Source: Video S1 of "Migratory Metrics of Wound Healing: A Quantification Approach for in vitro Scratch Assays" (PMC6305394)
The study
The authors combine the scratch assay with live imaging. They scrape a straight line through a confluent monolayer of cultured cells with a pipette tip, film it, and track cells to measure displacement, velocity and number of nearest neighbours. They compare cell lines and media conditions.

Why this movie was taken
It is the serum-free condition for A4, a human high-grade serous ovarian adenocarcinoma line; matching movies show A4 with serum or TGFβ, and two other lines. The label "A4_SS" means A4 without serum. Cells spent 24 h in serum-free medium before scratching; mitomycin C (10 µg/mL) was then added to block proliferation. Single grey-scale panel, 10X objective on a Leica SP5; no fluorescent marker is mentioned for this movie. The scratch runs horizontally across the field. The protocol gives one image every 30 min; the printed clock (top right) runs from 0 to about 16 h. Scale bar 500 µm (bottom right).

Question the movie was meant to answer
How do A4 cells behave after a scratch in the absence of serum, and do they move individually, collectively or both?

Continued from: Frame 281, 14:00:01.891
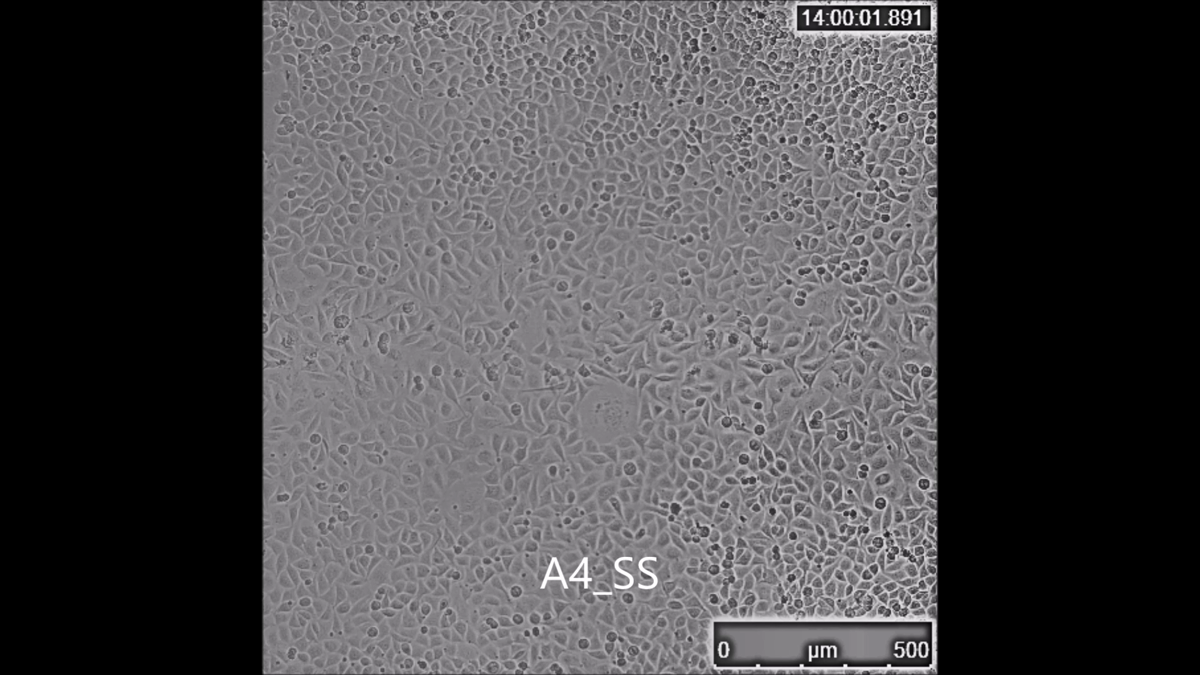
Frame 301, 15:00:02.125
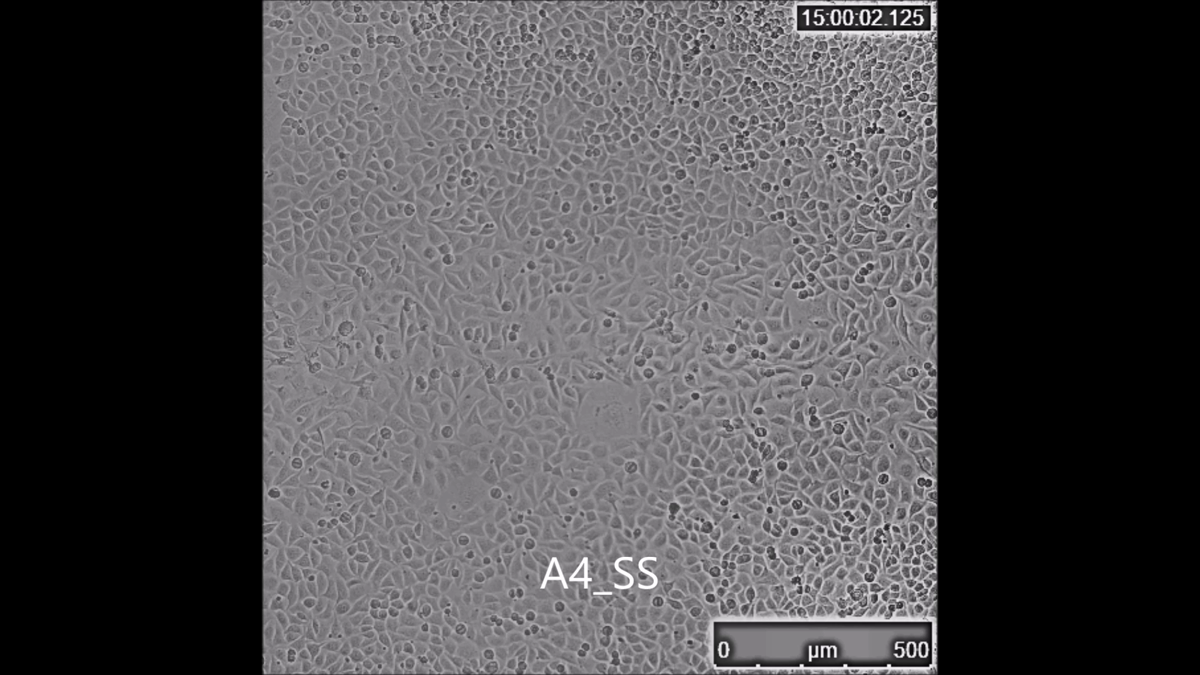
The starved monolayer now turns over its cells more than it moves: the broad cell and the compact clump deeper in the lower sheet stay put, while cells along the former wound change shape and divide. The several-armed cell near the last opening keeps its arms until 14:30, then draws them in and becomes a compact, dark body by 15:00. It has probably let go of its adhesions, perhaps to enter mitosis. Beside it, several long cells now lie along the seam, probably stretched between neighbours.

Behind the lower front, a few round cells carry a dark central bar, which fits chromosomes aligned at metaphase. One becomes a pair by 14:30 and is no longer rounded by 15:00; another keeps its bar for half an hour before pairing. A third rounds up by 14:30 and stays single. Mitotic timing therefore varies between cells.

One smooth patch on the right has a granular centre, so it is probably a very flat cell rather than a gap.

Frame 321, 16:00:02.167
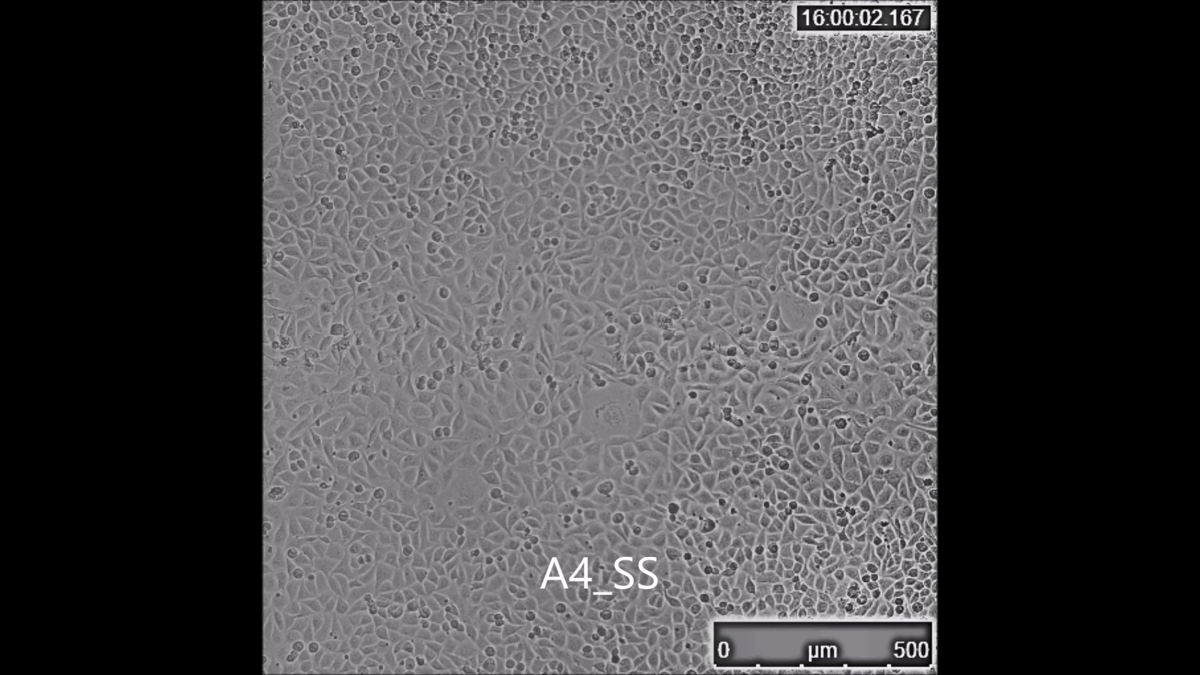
The starved monolayer has settled into turnover, with no net advance. The formerly several-armed cell near the last opening stays compact at 15:30 and by 16:00 is round with a dark central bar, which strengthens my guess that it drew in its arms to enter mitosis. Beside it, the long seam cells are less drawn out and some now look broader, so that tension has probably eased.

Below the broad cell, a cell with a metaphase-like bar holds it until 15:30 and is a pair by 16:00, whereas another behind the lower front is no longer rounded by 15:30. A third stays round and single all hour, as if delayed. The broad cell and the compact, probably dead clump stay put.

Overall, starved A4 cells closed a 400 µm wound in roughly 12 h, mainly by loosely collective migration with a few temporary individuals. Division persisted despite mitomycin C, so closure here does not measure migration alone.

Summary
Starved A4 cells form a sheet in which free space, probably with autocrine signals, sustains movement without serum. At 0 h the gap was about 400 µm wide and nearly cell-free. By 00:30 border cells protruded, and by 01:30 their bodies followed, probably through Rac-driven protrusion, integrin grip and myosin contraction. Leaders repeatedly extended, retracted and re-aimed processes, and roles changed hands. The gap was about half its width by 04:30 and a third by 06:00, roughly 20-25 µm/h per margin; the fronts met mid-gap by 09:30, and the right end was mostly filled by 12:30. Net advance then faded, consistent with contact restraint, while cells reshuffled, divided and respread until 16:00. Division ran from the first half hour to the last despite mitomycin C, so it contributed throughout.

Rows behind the edge advanced too. The broad lower cell moved forward by more than 100 µm between 00:30 and 08:00, then stopped as the fronts met. A compact, probably dead cell about 300 µm behind the front was carried some 50 µm toward the wound between 04:00 and 08:00.

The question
Without serum, A4 cells protrude within half an hour and close the wound, and they do both: most move as a loose collective, and a few move individually. Collective movement shows at 02:30, where border rows advance together with followers close behind, in the lower-margin wedge from 04:30 to 07:00, and in the forward drift of rows far behind the edge. Individual movement shows in the upper-right scout, alone on bare substrate by 03:00 and still isolated at 08:00; it then rounded up and by 12:00 had broken into fragments, so this lone leader probably died. The movie answers the question partly. The mixture is clear, but junctions are invisible, so proximity cannot prove coupling, and no tracks give the proportions. In the matching serum movie a gap of similar width narrowed to about 130 µm by 3 h, against about 280 µm here, and cells crossed mid-gap by about 4 h, so starvation slows closure without abolishing it; that movie lists no mitomycin C and has loose cells in the gap, so serum is not the only difference. Division prevents reading closure as migration only.

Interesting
1. Cells divide despite mitomycin C. Round cells become pairs and respread from the first half hour to the last, some after metaphase-like bars held for half an hour or more. Early divisions may be cells already past S phase; the late ones suggest an incomplete block or damaged cells entering mitosis late. In other human cells mitomycin C reduces the number of active replication forks but not their speed (PMC4278321). I am confident of division, not of the cause. EdU, γH2AX and a H2B reporter, across mitomycin doses, would test it.

2. The broad cell with a granular centre moves with the sheet, stops after closure and is not seen to divide. It is not the only giant: another, far back in the upper sheet, rounded at 03:00 into a sphere about 45 µm wide with a branched dark figure, probably a multipolar mitosis. Polyploid giant cells are known in high-grade serous carcinoma (PMC9012005). The broad cell may be carried by neighbours or migrate slowly. I have low confidence in ploidy and good confidence in the displacement. DNA staining, membrane labelling and traction-force imaging could separate these.

3. Leadership is temporary: processes often retract without moving the body, rounding tip cells are overtaken by neighbours, and the lone scout probably died. Weak adhesion, or mitotic loss of grip, could limit leaders. I am fairly confident of the turnover, less of the mechanism. Paxillin and Rac reporters, with E-cadherin perturbation, would test it.

